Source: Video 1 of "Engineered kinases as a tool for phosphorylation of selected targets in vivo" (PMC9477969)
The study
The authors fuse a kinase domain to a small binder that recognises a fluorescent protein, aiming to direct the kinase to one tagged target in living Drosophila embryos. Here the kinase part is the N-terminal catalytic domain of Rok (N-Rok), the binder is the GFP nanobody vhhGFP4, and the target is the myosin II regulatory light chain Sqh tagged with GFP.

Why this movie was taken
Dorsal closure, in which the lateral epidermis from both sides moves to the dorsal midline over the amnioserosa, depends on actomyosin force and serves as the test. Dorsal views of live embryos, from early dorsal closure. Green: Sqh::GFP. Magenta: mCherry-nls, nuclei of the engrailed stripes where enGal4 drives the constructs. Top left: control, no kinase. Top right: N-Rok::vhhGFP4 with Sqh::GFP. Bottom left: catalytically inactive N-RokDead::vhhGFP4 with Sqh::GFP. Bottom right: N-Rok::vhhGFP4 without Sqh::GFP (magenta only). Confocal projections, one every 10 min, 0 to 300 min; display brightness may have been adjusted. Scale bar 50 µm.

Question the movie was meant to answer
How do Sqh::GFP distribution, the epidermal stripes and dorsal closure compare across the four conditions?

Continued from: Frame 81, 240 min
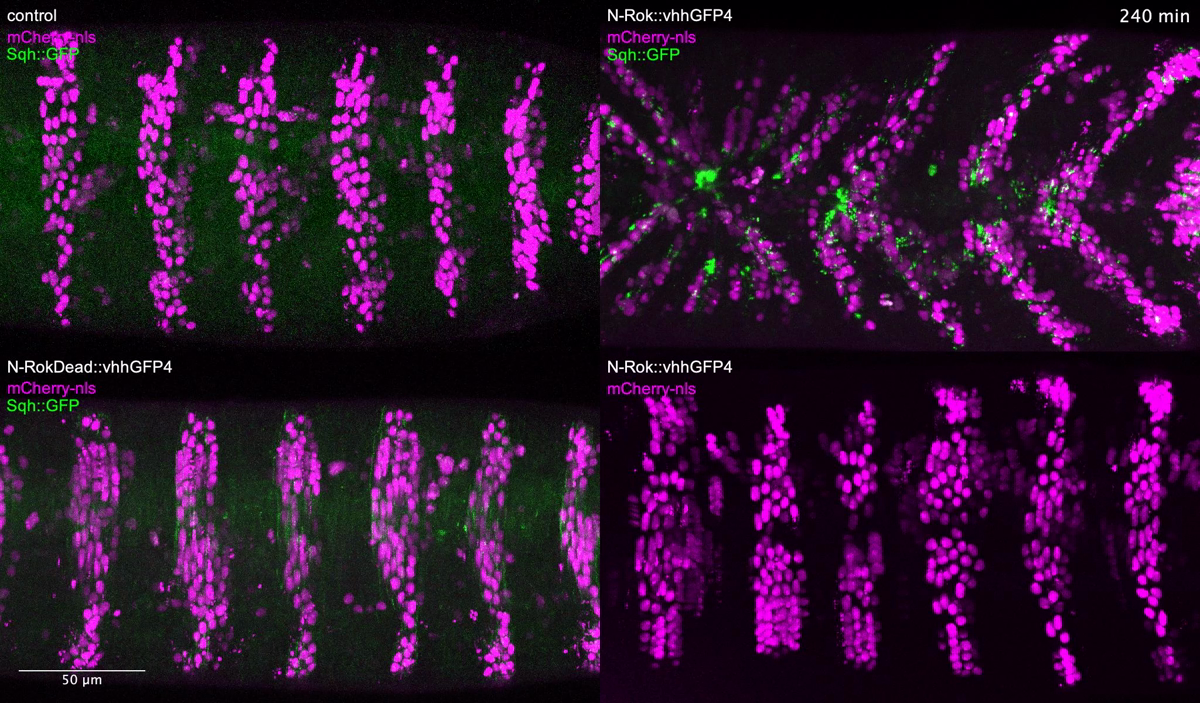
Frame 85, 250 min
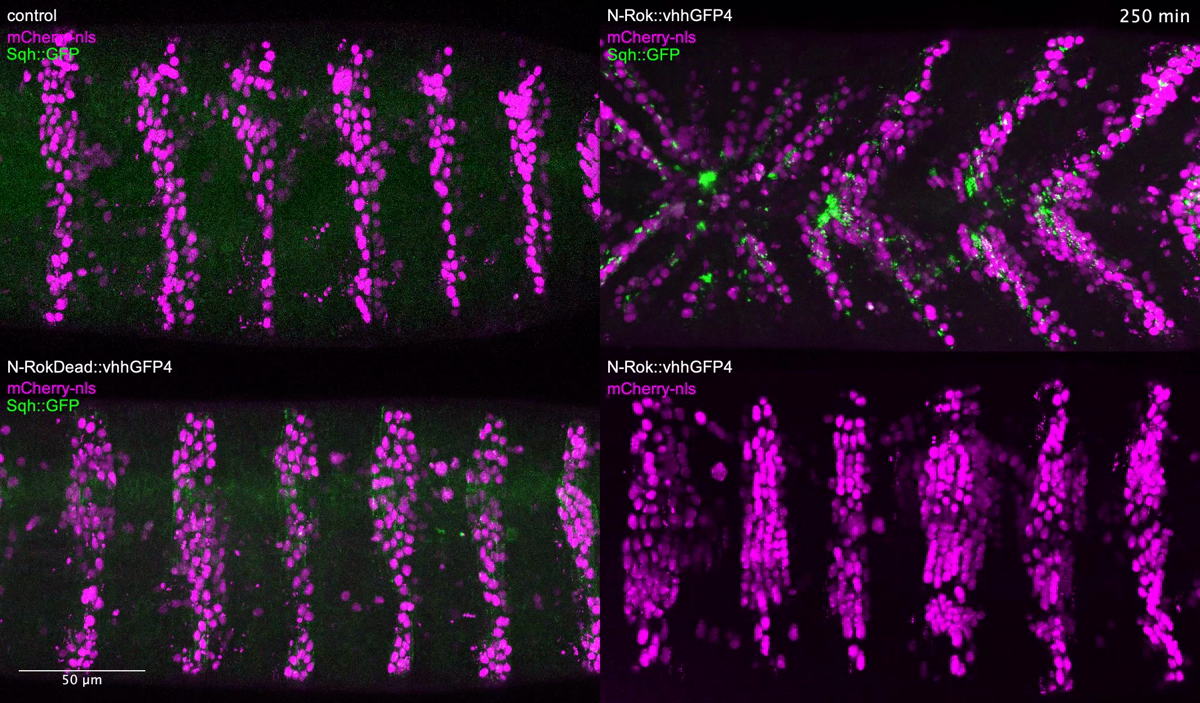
The untargeted kinase embryo now appears to complete closure: the last space of up to about 12 µm in its middle stripes fills, and facing halves join in register into nearly straight, continuous stripes. N-Rok without Sqh::GFP therefore permits orderly closure to about the end, although streaked nuclei in these stripes could hide a sliver of opening, and the unlabelled margin cannot confirm the seal. A large, dim marked nucleus, probably amnioserosa, still lies beside one of them at the midline.

With active N-Rok, the anterior pucker persists and its myosin focus stays compact. In the next stripe back, scattered Sqh::GFP clumps at the chevron tip gather into a larger, brighter patch, suggesting that the contractile knotting is not confined to the first focus. Clumps remain while the seam myosin of the two other labelled embryos has long faded, consistent with sustained phosphorylation.

N-RokDead nuclei are round again, so their earlier stretching was movement, probably twitching. The control's sideways-spread nuclei also leave view, so that spread was transient rather than a lasting rearrangement of the stripe.

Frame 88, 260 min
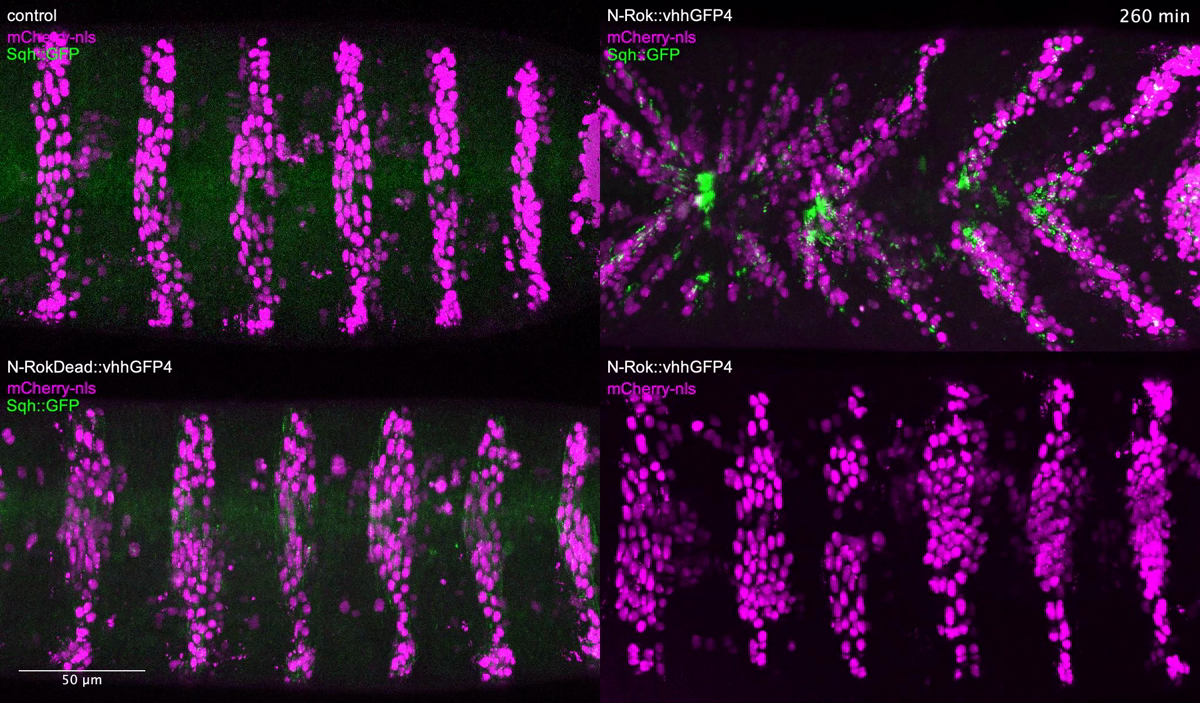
The active-kinase embryo keeps its anterior pucker, and its main myosin focus now looks about twice as long, roughly 16 µm, as a small neighbouring clump disappears. Merging under tension is possible. However, the focus lengthens across the body and short streaks converge on it, so movement during the z-stack is at least as likely. The next chevron's patch stays about 12 µm long, and nuclei crowd into spokes around both. Sustained phosphorylation probably keeps this myosin assembled long after normal cables have disassembled.

Without Sqh::GFP, nuclei in the formerly streaked stripes are distinct again, and the third visible stripe shows a nucleus-free space of about 12 µm near the midline, much as at 240 min. Streaking may have hidden a remaining gap at 250 min, or nuclei may have shifted or left focus. Nuclei alone cannot decide this, because one stripe of the closed control also showed a break of about 12 µm near the midline at 220 min. Facing halves stay aligned.

Control stripes straighten and show more rows of nuclei, and N-RokDead nuclei stretch again near the midline; both probably reflect intermittent body movement.

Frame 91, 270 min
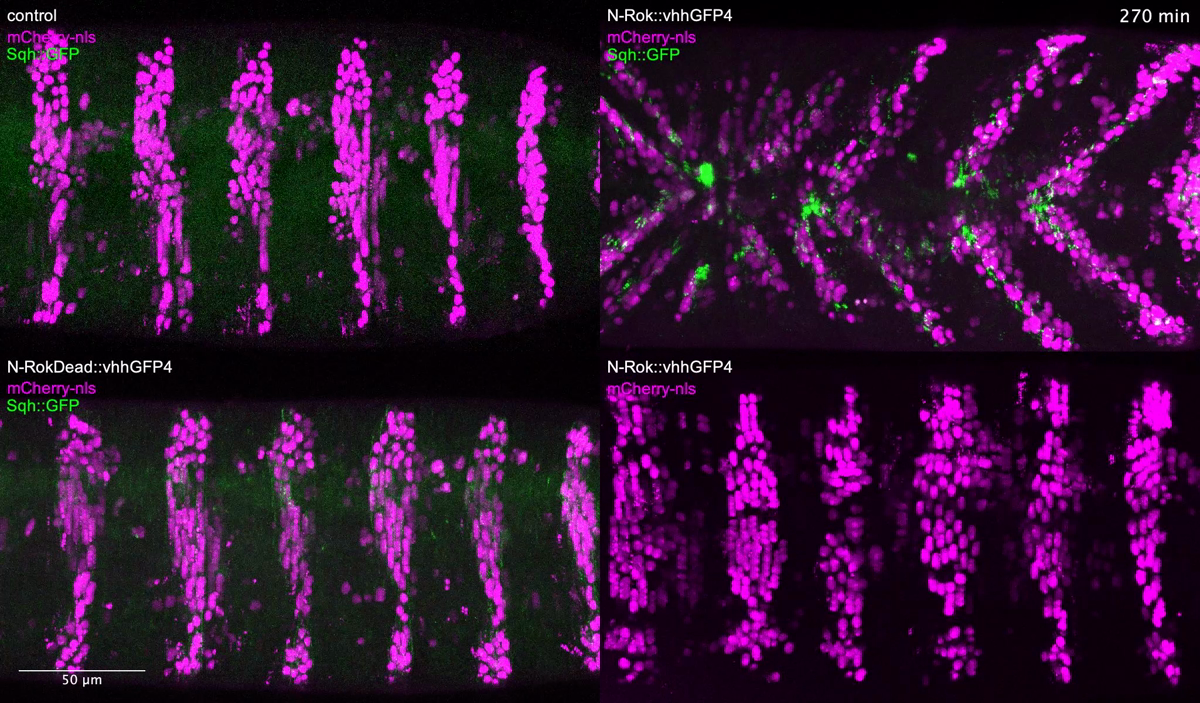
Muscle-driven movement probably now dominates the closed embryos. Control nuclei become streaked in two posterior stripes, while several stripes narrow almost to single file on one flank. Nuclei elsewhere in the same stripes stay round, so twitching or rolling during the z-stack explains this better than epidermal remodelling within 10 min. N-RokDead nuclei remain drawn out near the midline.

With active N-Rok, the anterior pucker persists, but its main myosin focus returns from about 16 to 9 µm, the next patch also shortens to about 9 µm, and the streaks converging on the focus fade. Such a quick reversal fits movement, or at most a brief contraction, rather than steady tightening. Clumps still mark the bent stripes, and those at the facing tips of the next chevron back remain apart, so the misaligned tissue is not straightening.

Without Sqh::GFP, nuclei partly fill the third stripe's midline space, while similar breaks appear laterally in neighbouring stripes, away from any closure seam. Such breaks are therefore weak evidence of an unclosed hole.

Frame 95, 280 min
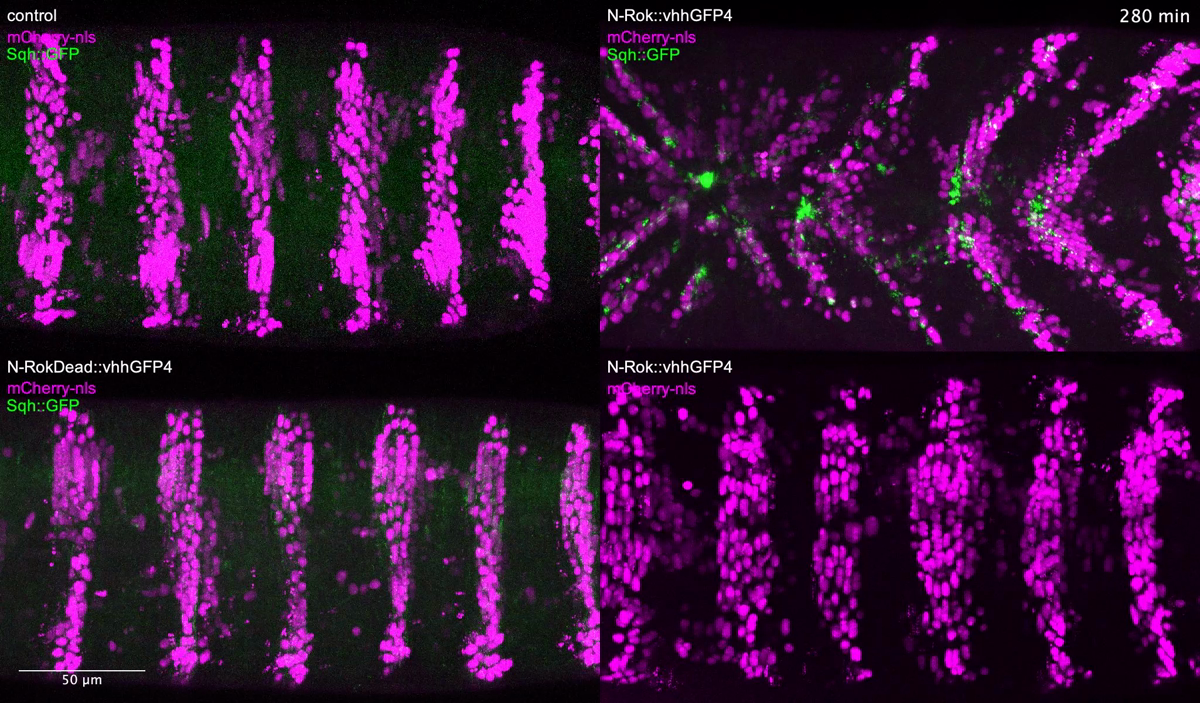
The untargeted-kinase embryo is probably closed, though nuclei cannot prove it. The nucleus-free space in its third visible stripe stays small, about 6-7 µm near the midline, well below the 12 µm of 260 min, and facing halves remain aligned. A large, dim marked nucleus beside it could be amnioserosa lying beneath the epidermis. Nuclei in this embryo look mostly round again, as expected of twitching.

The closed control probably contracts or rolls as a unit. Nuclei crowd into dense patches on one flank at nearly the same level in all visible stripes, where several had been almost single file, while the earlier streaked nuclei are round again. In N-RokDead, stretched nuclei shift from the midline to one flank. Such coordinated, reversible changes suggest muscle activity, though z-motion could duplicate some nuclei.

With active N-Rok, the pucker persists around a smaller myosin focus, about 6-7 µm wide, and the next patch remains compact. Further back, chevrons blunt near the midline but remain bent and clump-bearing, so targeted myosin stays assembled without the tissue recovering its register.

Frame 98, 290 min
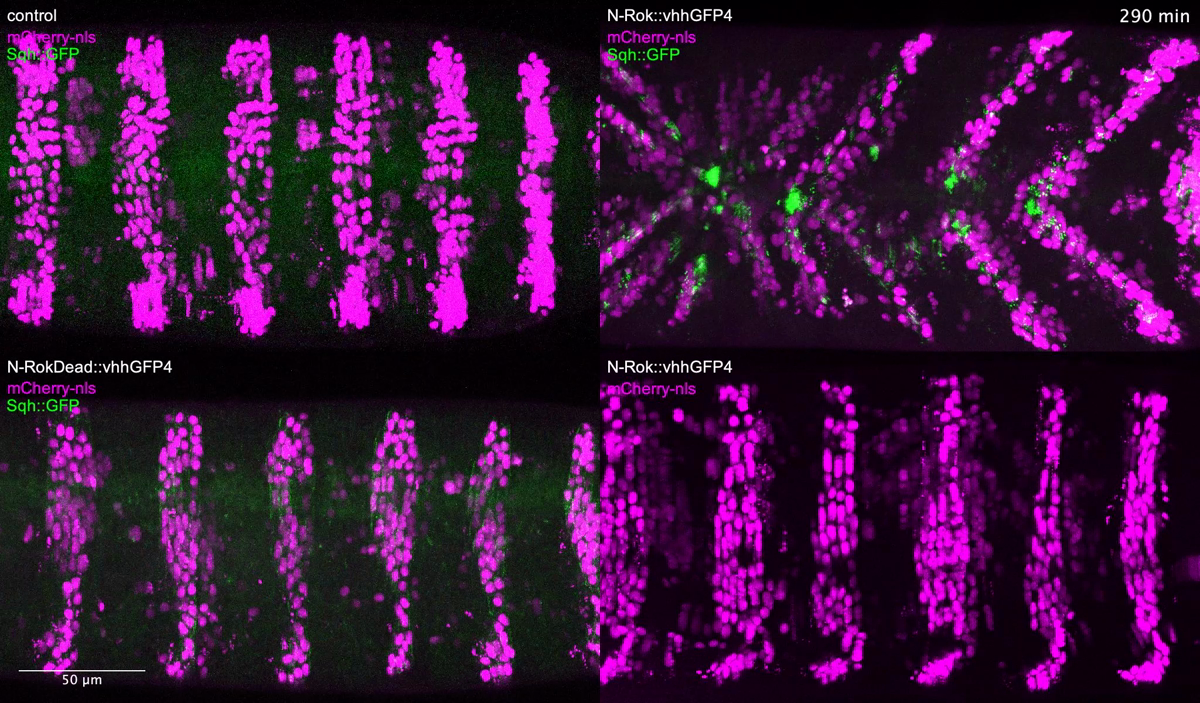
The three straight-striped embryos keep moving without losing their closure, probably through muscle contraction or rolling. In the control, the crowded patches shift about 20 µm further toward the lateral edge of one flank in nearly every stripe, while nuclei above them spread into wider stripes and, on the other flank, line up in short rows across each stripe. N-RokDead nuclei are round again. Without Sqh::GFP, nuclei now look drawn out in several stripes, and all the visible stripes bend headward at one lateral end. Such a shared bend points to movement of the whole body wall rather than local remodelling, and facing halves remain continuous through the midline.

With active N-Rok, the pucker and chevrons hardly change. The main myosin focus stays about 6–7 µm wide, the next patch remains compact, and the clumps at the facing tips further back are still nearly 20 µm apart. Targeted myosin thus stays clumped and the tissue misaligned, long after the seam myosin faded in the control and N-RokDead embryos.

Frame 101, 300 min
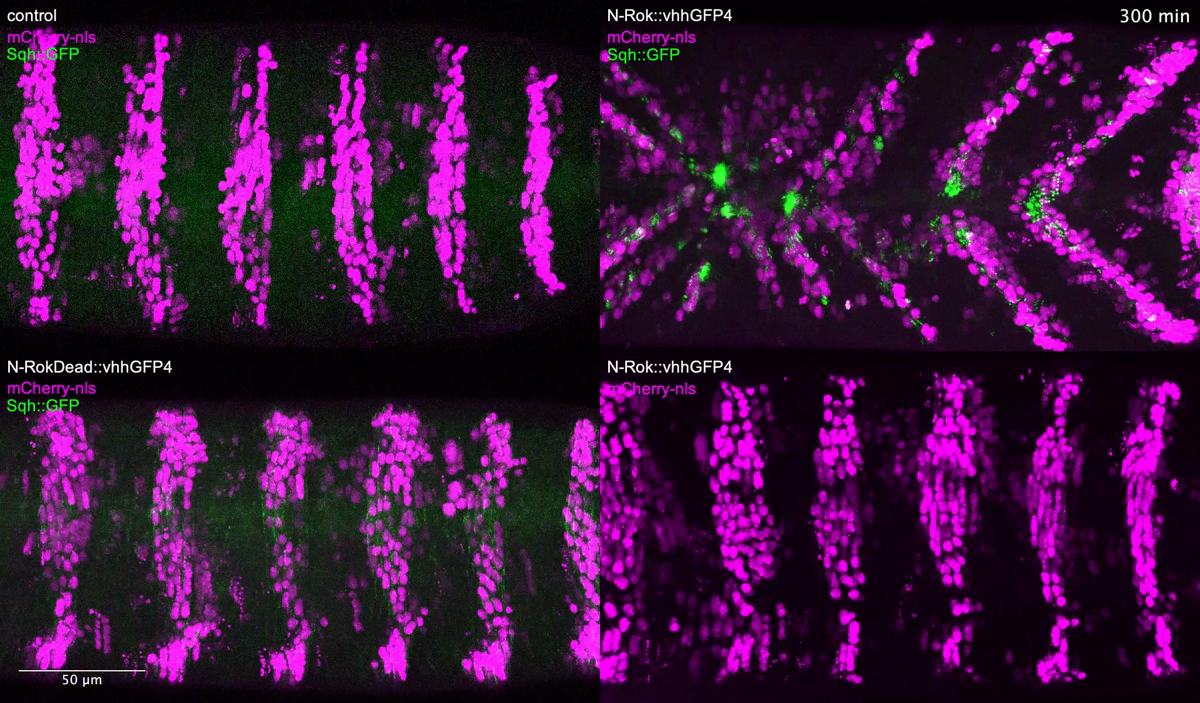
The active-kinase embryo ends the movie with its defect intact. A second compact myosin focus appears in the anterior pucker, about 14 µm from the main one and across the midline, probably by gathering of scattered clumps, although movement could have brought it into view. Spokes and chevrons remain bent, and facing tips further back stay nearly 20 µm apart, so targeted myosin remains clumped without restoring register.

The other embryos move without reopening. In the control, the lateral crowding vanishes and nuclei bunch near the middle of narrower stripes within 10 min, while N-RokDead nuclei crowd at both lateral ends. Without Sqh::GFP, the shared lateral bend straightens and nuclei thin out at one lateral level, away from the closure seam. These reversals support muscle-driven movement.

Across the movie, only catalytic N-Rok with its GFP target gives persistent large clumps, slow zippering, loss of the amnioserosa from the anterior gap and puckering. Targeted myosin phosphorylation is the likely cause, and foci made by a related light-recruited Rok do contain phospho-Sqh (PMC12135000). Phosphorylation is not measured here, however, and each condition shows one embryo.

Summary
Dorsal closure joins two epidermal sheets over the amnioserosa. Amnioserosa contraction, a leading-edge actomyosin cable and zippering at the canthi are known to drive it. The nanobody should bring N-Rok to Sqh::GFP in engrailed stripes only. At 0 min, active N-Rok had already gathered myosin into clumps at stripe tips, whereas the control and N-RokDead embryos had smooth cables. The control zipped rapidly around 80 min and closed by about 100 min. N-RokDead closed between 120 and 140 min. Their seam myosin faded over the next 30–60 min, first where fusion came first. With active N-Rok, zippering lagged and the slit joined from the posterior. Between 120 and 150 min the amnioserosa withdrew from the anterior end, and the flanks there spread from about 35 to 46 µm apart. They then drew together, to about 18 µm at 220 min, and by 240 min had bunched around a bright myosin focus, which persisted to 300 min beside bent, misaligned stripes. Without Sqh::GFP, the embryo probably started younger, and its stripes met in register, with closure likely by 250–280 min. From about 220 min, intermittent streaking and crowding of nuclei probably reflected muscle-driven movement.

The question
The movie answers this partly: the qualitative contrast is clear, the mechanism and rates are not. Active N-Rok with Sqh::GFP gives clumped myosin (0 min), an anterior gap that widens (150 min), and chevrons with a pucker (240–300 min). N-RokDead keeps a smooth cable, forms a normal seam at 150 min and ends with straight stripes, like the control, although its stripes hold about 30–45% more Sqh::GFP than the epidermis between them, partly as puncta. N-Rok without Sqh::GFP also closes in order (150, 220 and 300 min), so both catalysis and the target appear necessary. Each condition shows one embryo, starting stages differ, phosphorylation is unmeasured, and myosin and the margin are unseen without Sqh::GFP. Breaks between nuclei also occur in the closed control, so they cannot time closure exactly. Sealing of the puckered embryo is unconfirmed.

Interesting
1. The anterior gap reopens before it closes. The amnioserosa probably detaches there, and the flanks recoil before a purse string gathers them. In another embryo of this genotype from the same study, the amnioserosa also tears and the hole stays open to 285 min. Contraction of the stripes themselves may help, since induced contraction of the lateral epidermis stops or reverses the leading edge (PMC9148979). I am sure of the widening, fairly sure of the withdrawal, unsure of the cause. Imaging a membrane or integrin marker at the amnioserosa border, laser cuts, and driving the kinase in epidermis but not amnioserosa would test this.

2. Stripe-tip clumps gather into compact foci that last to 300 min, whereas normal seam myosin fades. Sustained phosphorylation may prevent disassembly and pull neighbouring margins together; a light-recruited Rok likewise gives phospho-Sqh foci, mispaired segments and delayed closure (PMC12135000). Persistence is clear; active contraction is a guess. Phospho-Sqh staining of late foci, FRAP and laser ablation, plus release of the kinase after contact, would help.

3. N-RokDead stripes carry extra, punctate Sqh::GFP. An embryo expressing nanobody alone in the same study does too, and closes by about 110 min, so the binder probably stabilises or gathers its target without delaying closure. N-RokDead's later closure may then reflect stage. Stage-matched embryos with closure rates quantified would settle this.

